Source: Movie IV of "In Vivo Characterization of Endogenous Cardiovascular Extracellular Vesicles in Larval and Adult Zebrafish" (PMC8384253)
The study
The authors use transgenic zebrafish with membrane-tethered fluorophores in chosen cell types, to test whether extracellular vesicles can be traced to their cell of origin in living animals.

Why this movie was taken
It is part of the live imaging of the peripheral circulation in anaesthetised, agarose-mounted Tg(kdrl:mCherry-CAAX) larvae, probably 3 days post-fertilization as in the matching figure. An endothelial promoter drives membrane-tethered mCherry (red). Left column: dorsal aorta (DA, arterial flow). Right column: caudal haematopoietic tissue (CHT, venous flow). Top row: brightfield (grey) plus fluorescence; bottom row: fluorescence alone. Anterior is probably left. Each column has its own clock in seconds; in the last frame the left reads 0.00 and the right 7.78, so the columns may play in turn. Scale bars 5 µm.

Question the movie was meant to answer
Is any red signal seen apart from the vessel walls, and if so, where is it and how does it behave relative to the blood and blood cells?

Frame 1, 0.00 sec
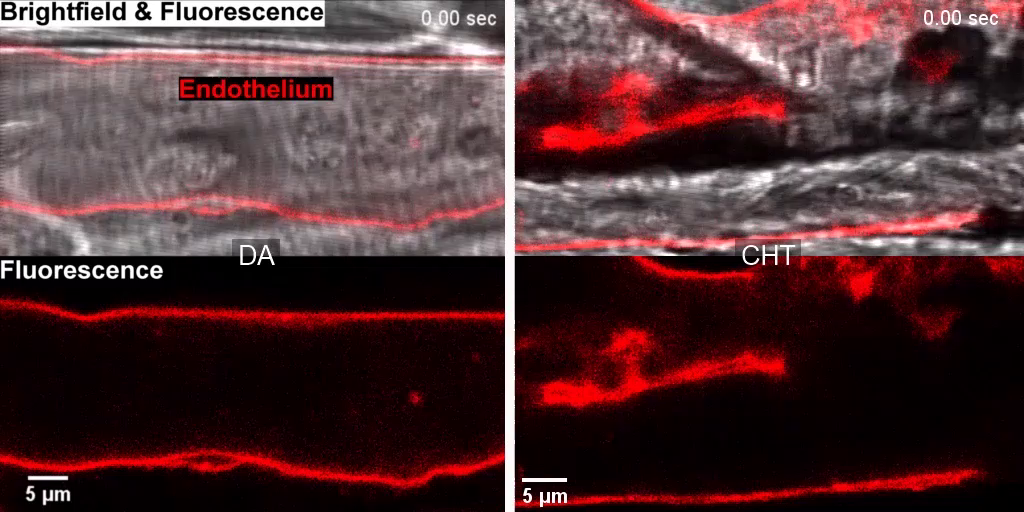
The endothelium lines two stretches of the larval circulation: the dorsal aorta, which carries pulsatile arterial blood tailward, and the caudal haematopoietic tissue, a venous plexus that returns it more slowly and where blood stem cells lodge. The CAAX tail anchors mCherry to the endothelial plasma membrane, so any vesicle budded from these cells should carry the label away. The experiment asks whether such membrane is found free in the blood, and how it travels among the unlabelled blood cells.

At this moment the aortic endothelium forms two thin, continuous walls around a lumen roughly 18 µm wide. The ventral wall splits into a small lens, probably the luminal and outer membranes of one cell parting around its nucleus, though a haemogenic cell is possible. Blood cells appear only as smeared, grainy shapes, consistent with flow during the scan. One mCherry spot, about 1 µm across, lies in the lumen clear of both walls, and two fainter ones lie dorsally, one just beneath the wall. They are candidate endothelial vesicles, although larger cell fragments or wall projections cut in cross-section would look similar.

In the caudal plexus, the endothelium forms broad, irregular patches around a channel of streaked blood, with no distinct free spot yet. One frame cannot show whether the aortic spots move.

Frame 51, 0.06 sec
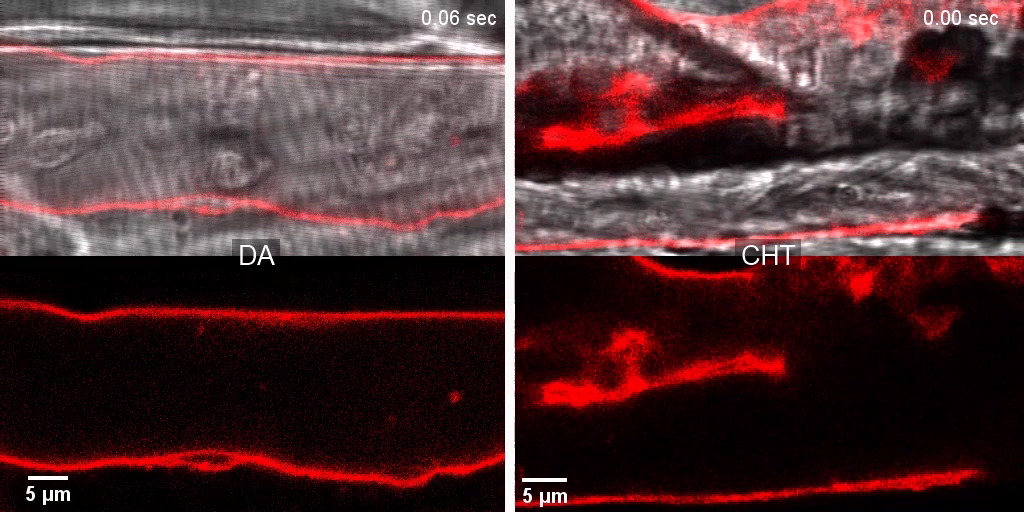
The aortic blood is carrying the mCherry-labelled particle downstream, probably tailward. It advances about 5 µm in 0.06 s, roughly 80 µm/s, while both endothelial walls and the ventral lens stay in place. That argues against a fixed wall projection and supports a free body bearing endothelial membrane. A second, fainter spot just beneath the dorsal wall advances by the same 5 µm, so it too is carried rather than anchored. Two unlabelled blood cells shift about the same distance in the same direction, so both particles are probably moving passively with the plasma.

This is slow for larval aortic flow, and the blood cells are now more sharply outlined than before, so the vessel may be in the low-flow part of the heartbeat; two time points cannot confirm that. Size and motion alone do not separate a large vesicle from a cell fragment.

The caudal plexus still reads 0.00, so its stillness says nothing about venous flow.

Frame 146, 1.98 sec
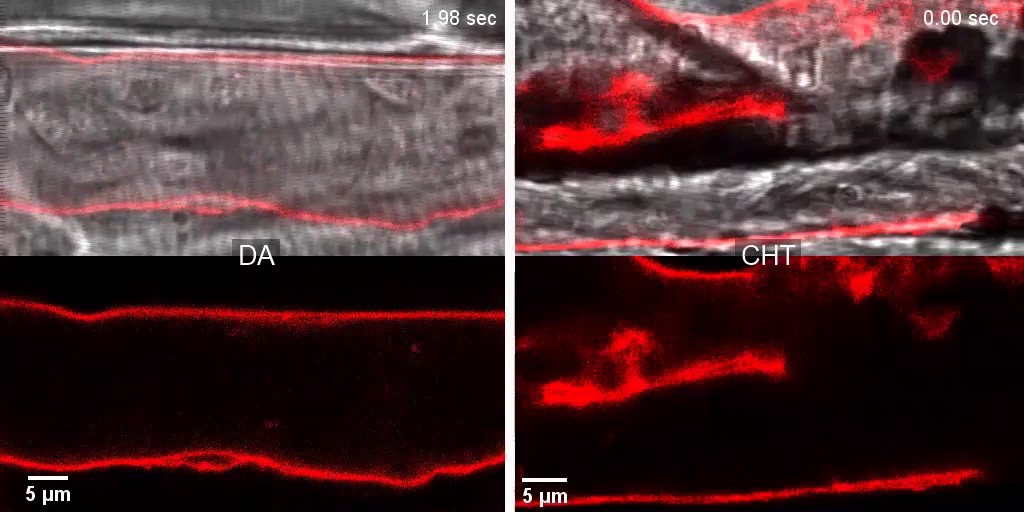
The aorta delivers a steady succession of mCherry-labelled particles past its walls, so the first was not a one-off. Over about 2 s, roughly twenty small bodies pass through this ~60 µm stretch, usually one to four in view at once, and each crosses in well under a second. The two faint ones now, each about 4 µm from a wall, are therefore new arrivals. They occupy varied depths across the lumen, as expected for particles mixed into the plasma.

The flow that carries them is uneven. Particles travel at about 140 µm/s near 0.1 and 1.5 s but only about 85–95 µm/s between about 0.4 and 1.3 s, as expected if each heartbeat pushes arterial blood forward, although few particles sample each beat.

Near 0.70 s one particle coincides with the downstream edge of an unlabelled blood cell. It might be attached, but brightfield collects light through a thick slice, so simple overlap is equally possible.

Both walls and the ventral lens keep their shape and no budding is visible, so these particles were probably released upstream or are recirculating. The caudal clock remains at 0.00.

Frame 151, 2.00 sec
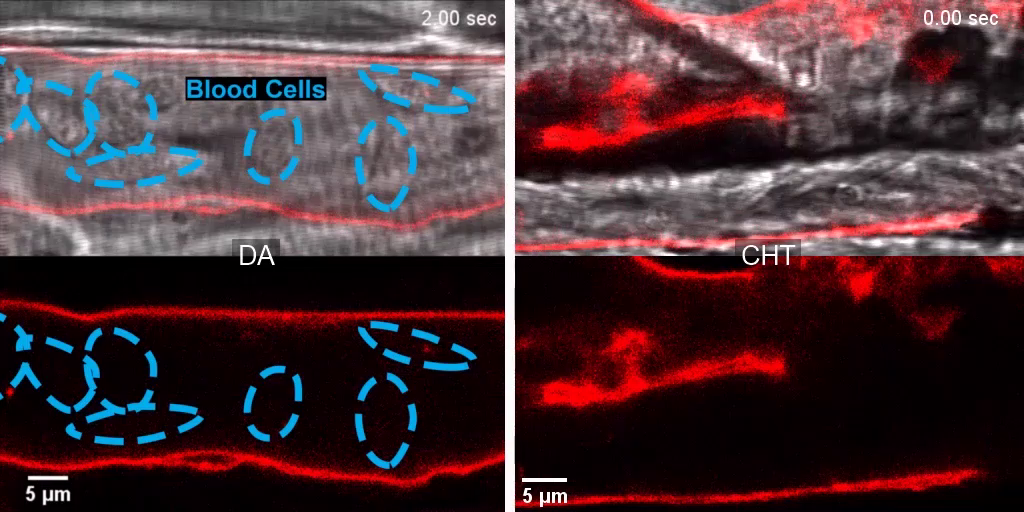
The aorta moves its labelled particles on with the blood: in about 0.02 s the two faint ones each advance roughly 1.5–2 µm, matching the earlier estimate of about 80 µm/s, and a brighter one enters from upstream. The movie's makers now outline seven blood cells. They are probably mostly erythrocytes, which in zebrafish are flattened and nucleated, so rounded and narrow profiles could be one cell type seen face-on and edge-on.

None of the outlined cells shows an mCherry rim, as it should if its own membrane carried the label. The particles, about 1 µm across against 8–14 µm for the cells, are therefore not intact labelled blood cells, though fragments remain possible.

The bright newcomer lies outside the outlines, apparently in plasma. The two faint ones fall within outlines, which could mean attachment or simply cells at another depth. The aortic walls hold still, and the caudal clock remains at 0.00.

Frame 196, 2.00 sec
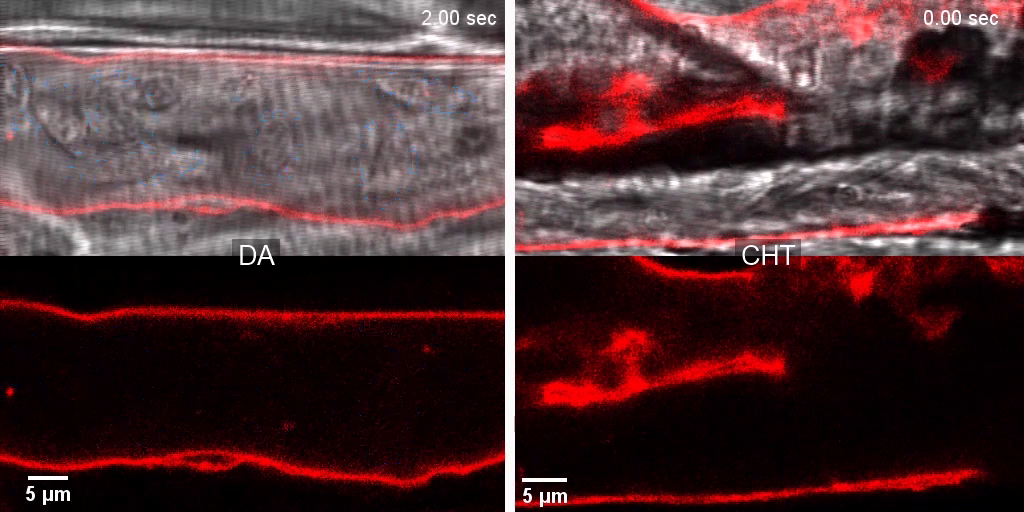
The blood has not moved: both clocks are held, so this is the same instant with the outlines lifted, and it adds nothing on particle speed or release.

The unobstructed view does strengthen one earlier point. The blood cells carry no detectable mCherry rim even where the dashes lay, while the endothelial membrane on both walls is strongly labelled. Label confined to small, separate bodies fits shed endothelial membrane better than whole labelled cells, although a very weak rim could go undetected.

The lumen now clearly holds one bright particle upstream and two dimmer ones nearer the dorsal and ventral walls. A still fainter, diffuse patch lies about 2 µm beneath the dorsal wall. It roughly overlaps a grainy blood cell that the caption had hidden, so seven was a minimum count. The patch may be an out-of-focus particle or a weak cell-associated signal; a still image cannot show whether it travels with that cell.

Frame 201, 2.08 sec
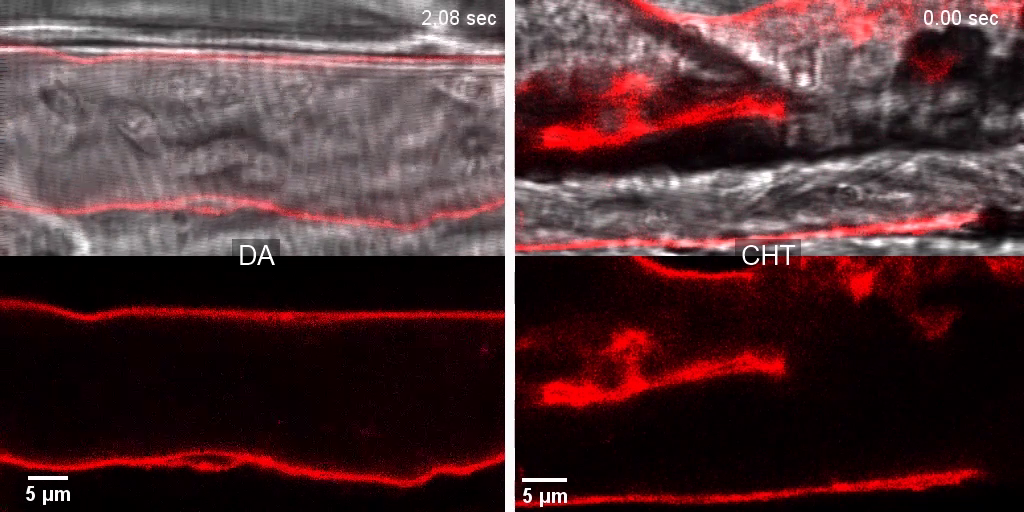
The aortic blood is moving again, and one dorsal mCherry particle travels with the cell it overlapped. Over 0.08 s the faint spot advances about 7 µm, while that blood cell, just beneath the dorsal wall, moves about 8 µm and still overlaps it. This makes attachment somewhat more plausible, but a free particle in neighbouring plasma would keep pace over so short a time.

An elongated blood cell further upstream moves about 9 µm, so flow is roughly 90–110 µm/s, slightly above the earlier 80. The heartbeat may be speeding it up, though the difference is close to measurement error.

The bright newcomer is no longer visible. At this speed it cannot have crossed the field, so it probably left the thin optical section, and counts in one plane will miss particles. A very faint ventral spot may be the earlier one carried downstream, but it is near the noise. The endothelial walls remain unchanged, and the caudal clock is still held.

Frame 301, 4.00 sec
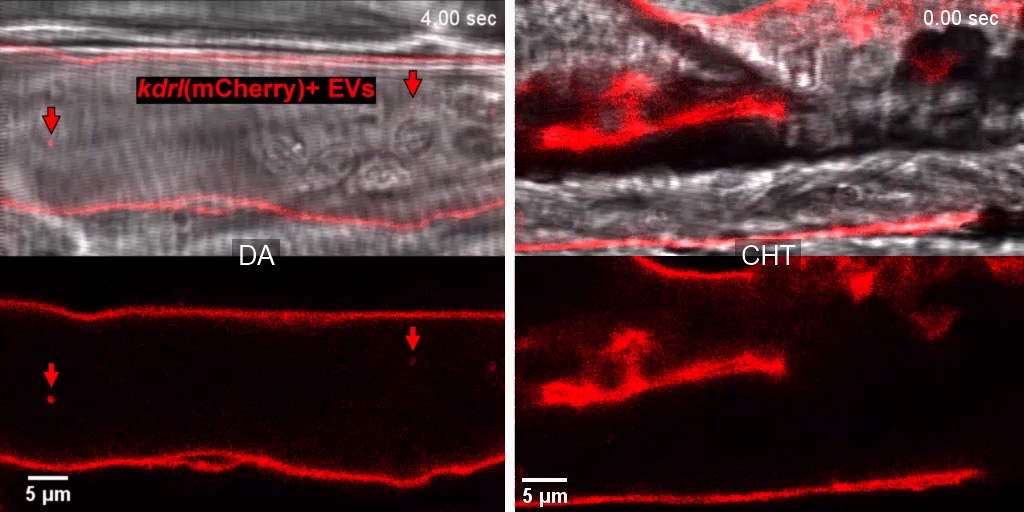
The aorta keeps bringing new endothelial-labelled particles past these walls, and the supply is uneven. Over 1.9 s, time for its contents to be replaced two or three times, the lumen shows anything from no visible spot to three or four. That fits sparse bodies scattered through the plasma and drifting in and out of the thin optical section.

The authors now mark two as kdrl(mCherry)+ EVs. The brighter, upstream particle lies near mid-lumen in a stretch without resolved blood cells, the clearest case yet of one travelling free in plasma. The fainter lies about 2 µm beyond the nearest rounded cell's edge, so attachment looks unlikely there too. Optical blur makes the apparent 1 µm an upper limit, and "EV" remains an interpretation, since fragments would look similar.

Blood cells pass as rounded, needle-like and crescent profiles, supporting flattened erythrocytes turning in the flow. The walls show no budding, and the caudal clock is still held.

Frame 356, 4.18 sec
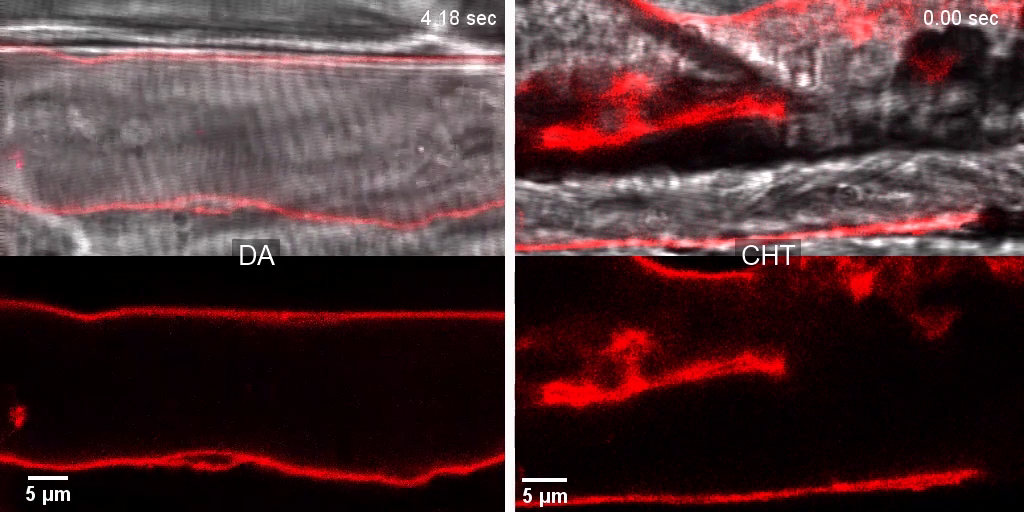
The aorta now carries a larger and more irregular body bearing endothelial membrane into view. It enters at the upstream edge as a clumpy mCherry patch, roughly 2 by 3 µm, in the lumen about 5 µm above the ventral wall. Earlier particles were compact spots of 1 µm or less, so the circulating label is not uniform in size. This body could be a cluster of vesicles, a fragment of a dying endothelial cell, or the edge of a labelled cell cut by the optical plane or by the limit of view; motion during the scan may also distort its outline. It weakens any reading of every labelled object as a single vesicle.

Flow has swept the bright arrowed particle about 12 µm downstream by 4.10 s and, now fainter, about 25 µm by 4.18 s. It speeds up from roughly 105 to 155 µm/s, as expected at the start of a heartbeat's push. A bright granule in a blood cell covers only about 15 µm in the same 0.18 s, near 85 µm/s. The particle outruns that cell, which supports free travel in plasma, probably closer to the fast axis of the vessel.

The walls show no budding, and the caudal clock is still held.

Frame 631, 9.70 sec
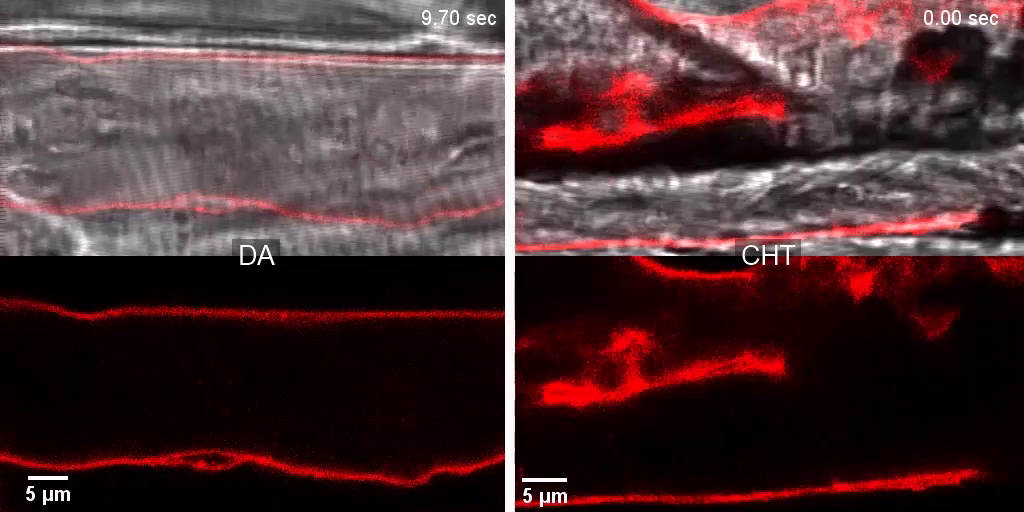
The aorta carries whole cell-sized bodies marked with endothelial membrane as well as compact particles. From 4.26 to 4.58 s the clumpy mCherry patch proves to be the leading cap of a rounded body about 8.5 by 6.5 µm, ringed with bright puncta, which crosses the lower lumen. It could be a macrophage that has taken up endothelial membrane, a blood cell derived from haemogenic endothelium, or a dying endothelial cell. Near 6.9 s another broken cluster of label crosses the dorsal lumen over the outline of a blood cell.

Attachment now has direct support. From 6.82 to 7.14 s one compact spot stays near the upstream end of an elongated blood cell while both travel about 28 µm, further than chance overlap readily explains, although matched flow at another depth is not excluded. Other spots pass clear of any resolved cell.

Arterial flow pulses: particle speed falls from over 150 µm/s near 4.25 s to about 70 µm/s by 4.8 s, and rises to about 145–150 µm/s near 7.15 and 8.0 s. Blood in view has been replaced eight or nine times, and supply stays irregular, from none to about six compact spots. The walls and ventral lens keep their shape without visible budding. The caudal clock is still held.

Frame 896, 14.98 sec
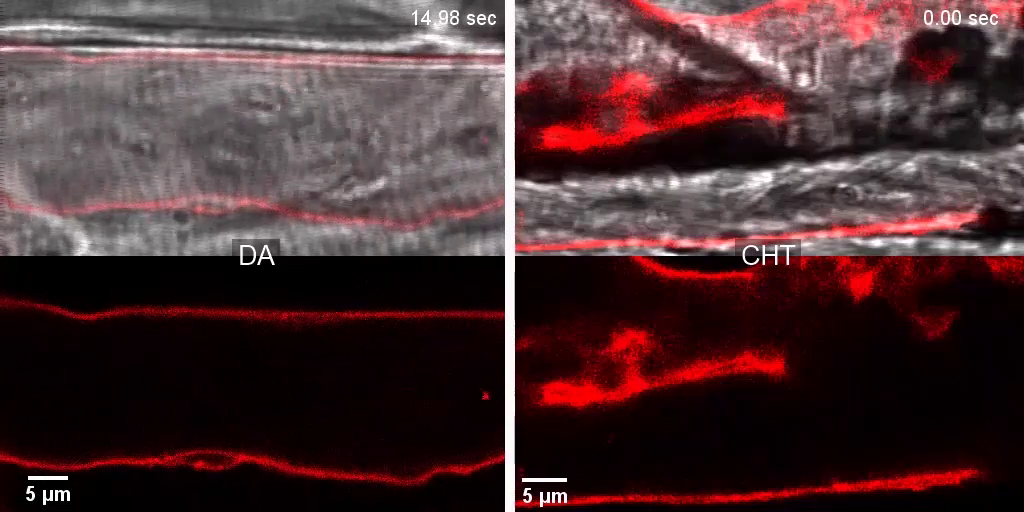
The aorta again carries endothelial label on cells as well as in separate spots. From 11.62 to 12.10 s a group of bright mCherry clumps, about 7 by 6 µm in all, crosses the dorsal half of the lumen. Its main cap stays on the upstream side of an oval blood cell throughout, so this label is on or in that cell. From 14.26 to 14.50 s a rounded cell carries a weak mCherry haze over its body and a bright spot about 3 µm upstream of its centre; spot and cell keep that spacing over about 23 µm, strong evidence for attachment or for label belonging to the cell. A similar haze covers a cell-like profile at 11.46 s.

Some blood cells are therefore labelled, which tempers the earlier claim that they lack it. Macrophages that have taken up endothelial membrane would look like this; so would young blood cells, since in other zebrafish work stem cells emerge from haemogenic endothelium of the aortic floor (PMC11136496).

Compact spots keep arriving, from none to about six in view, with no steady rise or fall. Fixed endothelial membrane loses about a third of its brightness by bleaching, yet the single spot now near the downstream end is about as bright as early ones. That fits particles brought in from outside the scanned stretch. No budding is visible, and the caudal clock is still held.

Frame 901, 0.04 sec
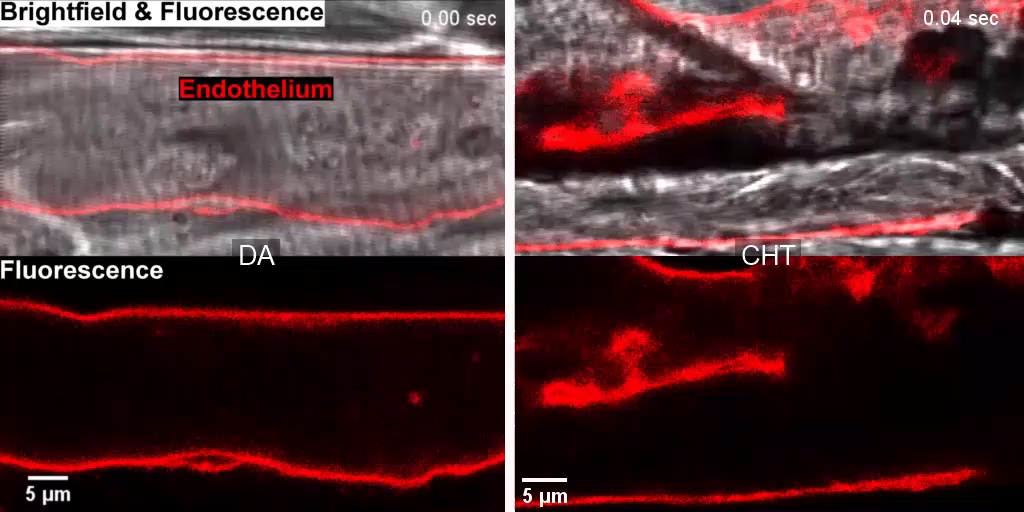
The caudal plexus is now the running vessel, and its venous blood is moving. Within 0.04 s the blood cells in the lower channel change from fine, lengthwise streaks to a broader, arched profile, while the mCherry-labelled endothelium around them keeps its shape. One step cannot give direction or speed. The channel of visible blood is only about 8 µm deep, against roughly 18 µm for the aorta, so cells 8–14 µm across probably travel nearly in single file, turned edge-on or bent. That would bring any vesicle close to both cells and wall, making free and attached particles harder to separate here.

No distinct endothelial particle lies in this channel yet. The lower wall's label stops beside a black patch, probably a pigment cell blocking light, so this need not be a real gap in the endothelium.

The aorta has returned to its opening instant and is held there, so its changed spots and brighter walls are not new events.

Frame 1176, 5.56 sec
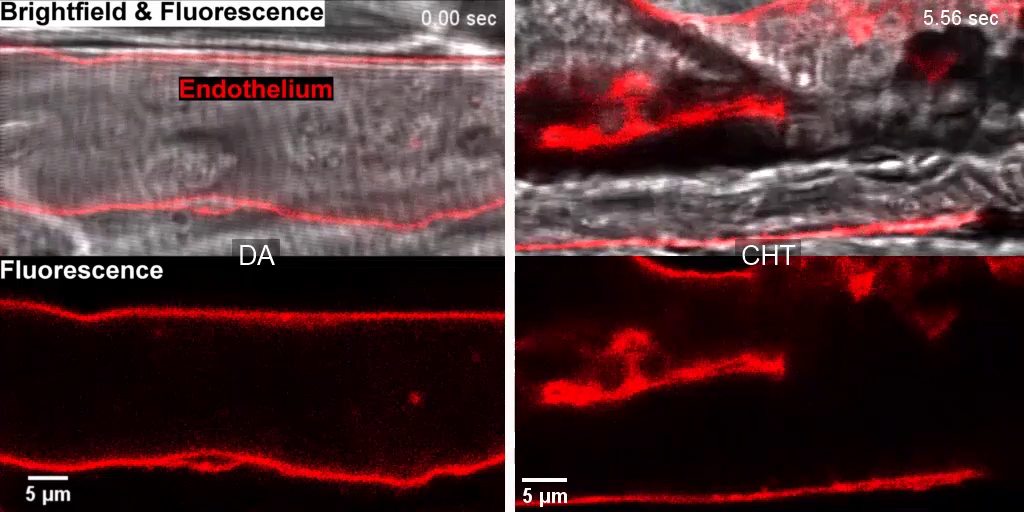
The caudal plexus passes venous blood through fixed endothelial channels, and it too carries endothelial-labelled particles, fewer and fainter than the aorta's. A weak mCherry spot moves headward at about 55 µm/s from 1.72 to 1.80 s. At 3.00–3.16 s a bright one covers 9 µm at about 58 µm/s, followed by an uneven, partly hollow group of puncta, so it may belong to a cell. At 4.84–5.16 s another creeps at only about 28 µm/s within about 1 µm of the lower endothelial wall. The surrounding blood moves headward at about 60 µm/s in most of this stretch, slower and steadier than the aorta. The creeping particle keeps moving, so wall drag can explain its pace without firm adhesion.

The blood cells change from grainy profiles to a smooth smear near 2.8 s, then to oblique bands and now curved, overlapping edges. This weakens my single-file reading: flattened erythrocytes probably stack or tilt past one another. The lumen may also be deeper than the blood in view, because a dark band, possibly pigment, separates it from the labelled endothelium above.

The endothelial patches, including the faint wedge beside the pigment, stay in place without visible budding. The aorta is still held.

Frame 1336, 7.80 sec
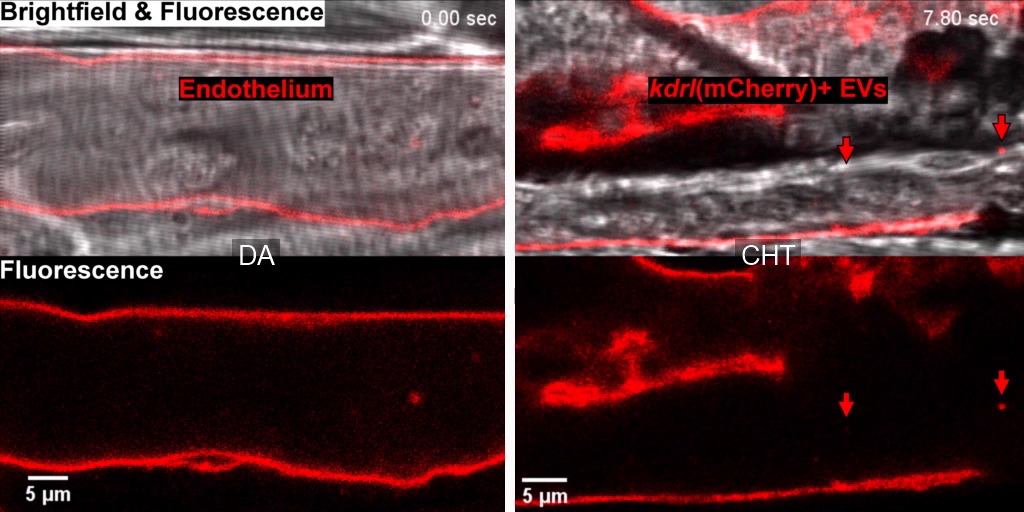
The caudal venous blood carries a compact endothelial particle headward along its upper edge, one of the clearest caudal tracks so far. The mCherry spot is in view by 7.40 s and advances about 14 µm by 7.64 s, roughly 60 µm/s, close to the pace of the blood around it, while the endothelium stays fixed. That fits passive carriage.

At 7.80 s, the instant held here, the authors mark two kdrl(mCherry)+ EVs: a compact spot about 0.7 µm across near the tailward limit of view, and one barely above noise farther headward. The brighter one lies upstream of every position the earlier spot held, so it is a new arrival. The fainter one is close to where the earlier spot was at 7.64 s. At 60 µm/s that spot should by now have gone about 9 µm farther, so the fainter mark is probably another body, unless the first slowed abruptly.

The brighter particle sits about 2 µm beyond the tip of a lens-shaped blood cell, so it looks free of that cell, though wall contact is possible. The blood profiles keep changing, while the endothelium stays fixed without visible budding. The aorta is still held.

